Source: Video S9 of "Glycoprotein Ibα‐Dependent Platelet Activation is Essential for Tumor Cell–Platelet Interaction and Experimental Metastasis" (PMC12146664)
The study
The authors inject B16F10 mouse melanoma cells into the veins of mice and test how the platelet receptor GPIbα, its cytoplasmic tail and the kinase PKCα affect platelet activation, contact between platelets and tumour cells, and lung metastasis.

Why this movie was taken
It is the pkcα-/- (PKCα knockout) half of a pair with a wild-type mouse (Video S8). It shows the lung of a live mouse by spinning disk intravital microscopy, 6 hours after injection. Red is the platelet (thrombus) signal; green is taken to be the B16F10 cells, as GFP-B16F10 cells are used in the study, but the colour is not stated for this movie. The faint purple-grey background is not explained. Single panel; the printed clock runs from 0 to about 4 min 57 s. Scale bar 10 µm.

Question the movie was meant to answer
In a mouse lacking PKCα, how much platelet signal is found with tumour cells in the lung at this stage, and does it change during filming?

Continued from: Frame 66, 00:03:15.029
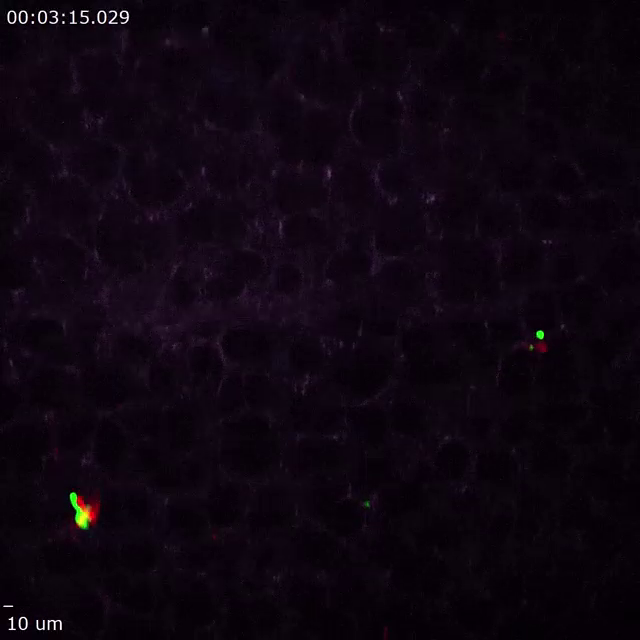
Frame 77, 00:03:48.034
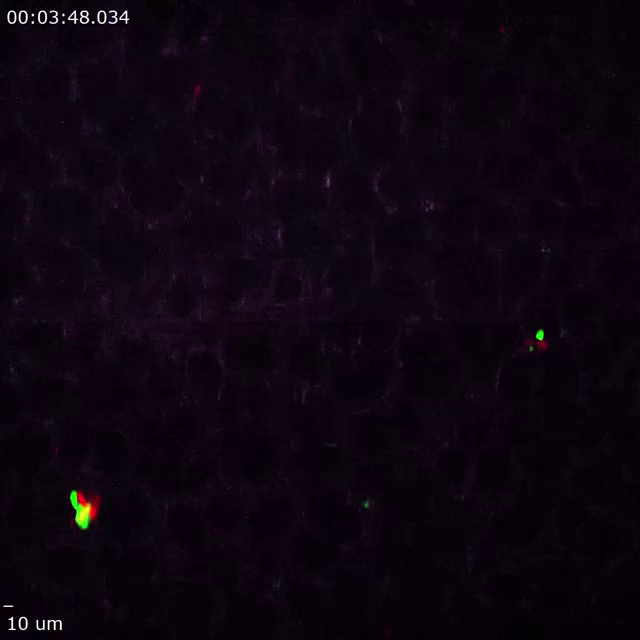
The melanoma cell and its PKCα-deficient platelets stay lodged together for another 33 seconds, with no sustained platelet gain or loss. The tumour cell's knobbed extension blurs and returns several times: it looks thicker at 198 and 213 seconds, narrow again at 216 to 219, fuller at 222, narrow at 225, then thick at 228 with the small lobe merged into a broad shoulder. The farther GFP-positive body stretches at 198, 213 and 228 seconds as well, so motion during exposure explains this better than remodelling. Platelet signal again ends about 3–4 µm closer to the extension's tip, and the distant deposit shifts the same way, repeating the earlier reversible offset.

The platelet deposit about 65 µm away persists throughout, which supports a held aggregate. Far from the tumour cells, a platelet speck appears at 222 and 225 seconds, and another, brighter, lies nearly 20 µm away at 228, although the tissue has ended near where it was. This may be one platelet travelling through a capillary or two separate ones; neither visibly joins the tumour-bound platelets.

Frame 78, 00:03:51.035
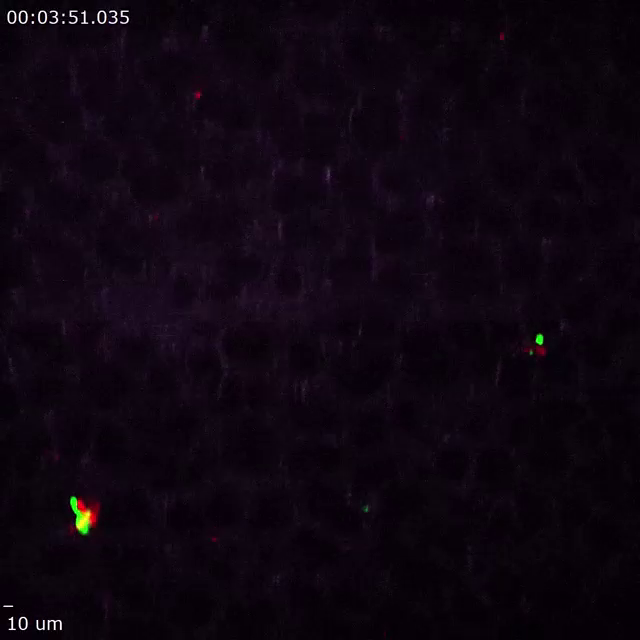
The melanoma cell and its PKCα-deficient platelets stay lodged together while the lung carries both about 6 µm toward the cell's blunt end within three seconds. The distant GFP-positive body and its platelets move a similar way, with little new offset between the markers. The tumour cell's waist and slimmer extension return, the shoulder again resembles a small branch, and the weak opposite patch brightens. These changes repeat earlier reversible ones, so neither remodelling nor platelet capture is shown.

The bright platelet speck far from the tumour cells remains and shifts about 5 µm with the tissue, as does another beyond it. Both are therefore probably held in capillaries, at least briefly, which weakens my suggestion of a platelet in transit, although a stop after travelling is possible. The speck about 140 µm from the large cell is clearer, while the deposit about 65 µm away is more diffuse. A few faint new specks could be passing platelets or noise; none visibly joins the tumour-bound deposit.

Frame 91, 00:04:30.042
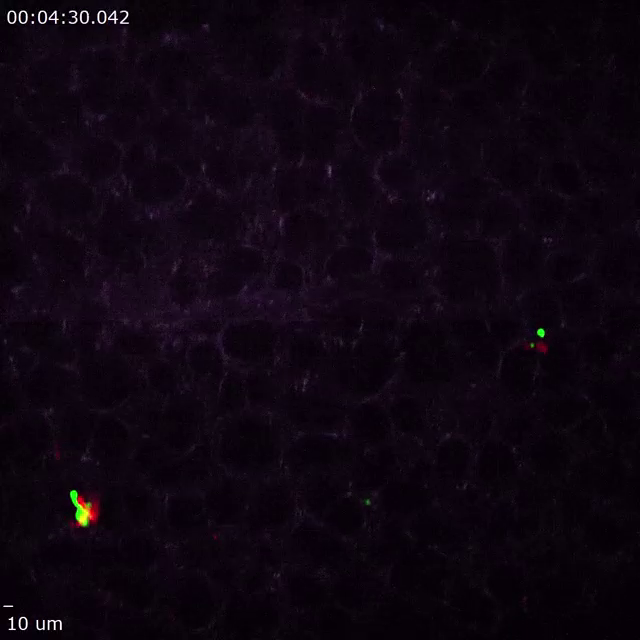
The melanoma cell and its PKCα-deficient platelets remain lodged together for another 39 seconds, with no sustained gain or loss. The lung carries the tumour cell back and forth, leaving it about 8 µm further toward its extension's tip; platelet signal lags by about 4 µm at both sites, repeating the reversible offset.

At 270 seconds complete, round alveolar walls stand out where mostly streaks showed just before, probably because the tissue moved less during exposure. The knobbed extension and a small lobe flanked by platelets are distinct in this sharper view, so both are probably real features of the tumour cell. The dim patch reaches closer to the blunt end, within earlier variation.

The bright platelet speck far from the tumour cells is still held at 237 seconds and gone at 240; at 243 a fainter speck lies about 10 µm away, continuing the line of its earlier step, then nothing is seen there. This favours a platelet that pauses and moves on through a capillary. The other far speck stays bright and fixed in the tissue until 258 seconds and is absent from 261, so it was probably released too, though a loss of focus is possible. The deposit about 65 µm from the large cell remains, and neither lost speck is seen joining the tumour-bound platelets.

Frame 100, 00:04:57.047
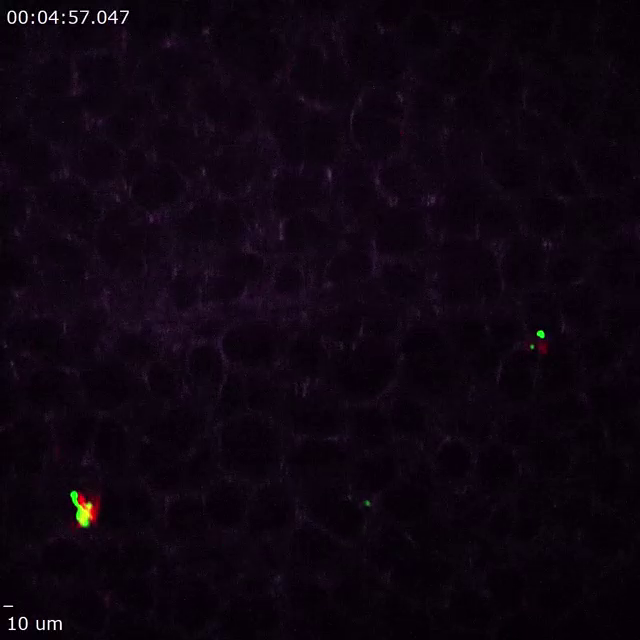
The melanoma cell and its PKCα-deficient platelets end the film still lodged together, with no sustained platelet gain or loss in this interval. Across the film, the one lasting drop came at about 18 seconds, when the flank deposit lost roughly a third of its early signal together with tumour GFP, probably through a change of depth; total platelet signal has stayed level since. Lung motion again carries the cell back and forth by several micrometres, and it keeps its knobbed extension. The small lobe brightens and is clearly continuous with the body, with platelets on both sides, so it is most likely a protrusion or fold of the same cell. The opposite patch and the deposit about 65 µm away fade within their earlier range. The speck about 140 µm away recurs until 294 seconds, then is not visible, probably out of focus.

If the genotype is right, platelets without PKCα can still be associated with an arrested tumour cell at six hours and withstand lung motion. The deposit formed before filming and was perhaps stabilised by fibrin, which is not labelled here. Slow platelet exchange could go unseen, and whether PKCα loss reduced the deposit requires comparison with wild-type mice across many tumour cells.

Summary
Melanoma cells injected into a vein become trapped in lung capillaries, where, in other work, they activate platelets that stick to them and to one another [PMC7179249]; PKCα supports granule secretion and the aggregation that depends on it [PMC2533697]. Here, six hours after injection, one large GFP-positive cell stays lodged from 0:00 to 4:57 with a partial platelet coat along its extension and one flank, and a weak patch opposite. Lung motion carries the cell and distant GFP-positive bodies back and forth together, by up to about 12–14 µm in three seconds.

Between 0:15 and about 0:27 the view changes lastingly: the large cell's broad body narrows, its flank platelets lose about a third of their signal, and distant GFP-positive bodies dim by up to about half. Because tumour and platelet signals fall together at separate sites, a depth change is likelier than shedding. From then on total platelet signal is level.

Later apparent reshaping, such as the knob blurring at 0:36, 0:45 and 2:42, reverses within seconds while a distant body stretches too, so it is mainly motion during exposure. Platelet offsets at 0:48, 2:57 and 3:12 also reverse, equally at two sites about 500 µm apart, probably because tissue moves between marker exposures. The knobbed extension and platelet-flanked lobe return repeatedly, so both are probably real. No crawling is visible. The deposit formed before filming.

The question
The movie answers partly. If the genotype is correct, platelets lacking PKCα still accompany a tumour cell at six hours: the large cell has a substantial but incomplete deposit, a small deposit lies beside a distant speck and body, and another small body has none. Apart from the early step at 0:18, the main deposit shows no sustained change from 0:36 through 4:57. Depth drift makes exact amounts unreliable, and slow exchange could be missed. In the film that file order makes the wild-type partner, platelets fill much longer, vessel-shaped stretches: about seven times the platelet area for about three times the GFP area. That direction fits a reduction without PKCα, but it compares single fields with uncertain labels and display settings; many cells are needed.

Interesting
1. Platelets cluster on one flank and between the extension and lobe, throughout. These recesses may be sheltered from flow, or the membrane there may be more adhesive. The asymmetry is fairly certain in this plane, its cause unknown. Three-dimensional stacks with labelled vessels and plasma flow would test this.

2. A distant platelet deposit lies between a tiny GFP-positive speck and a rounder body, about 11 and 15 µm from their centres; in the first 15 seconds the speck itself also carried platelet signal, while the body looked bare. These bodies could be tumour fragments, which B16F10 cells shed at narrow bifurcations in microfluidic models and tumour cells shed in vivo [PMC12376581], or parts of cells in other planes. I am moderately sure of the difference, unsure of identity. Nuclear, membrane and phagocyte labels with depth stacks would help.

3. Platelet specks away from the tumour behave differently. One about 140 µm away recurs in place from the start to 4:54; one about 65–70 µm away becomes distinct only at 2:27 and then persists. A very distant one holds for over two minutes and vanishes after 4:18, and another appears to step along a line between 3:42 and 4:03. Retention and occasional release of circulating platelets is likely, their origin a guess. Uninjected knockout controls, fibrin and P-selectin labels, and filming from injection would test it.

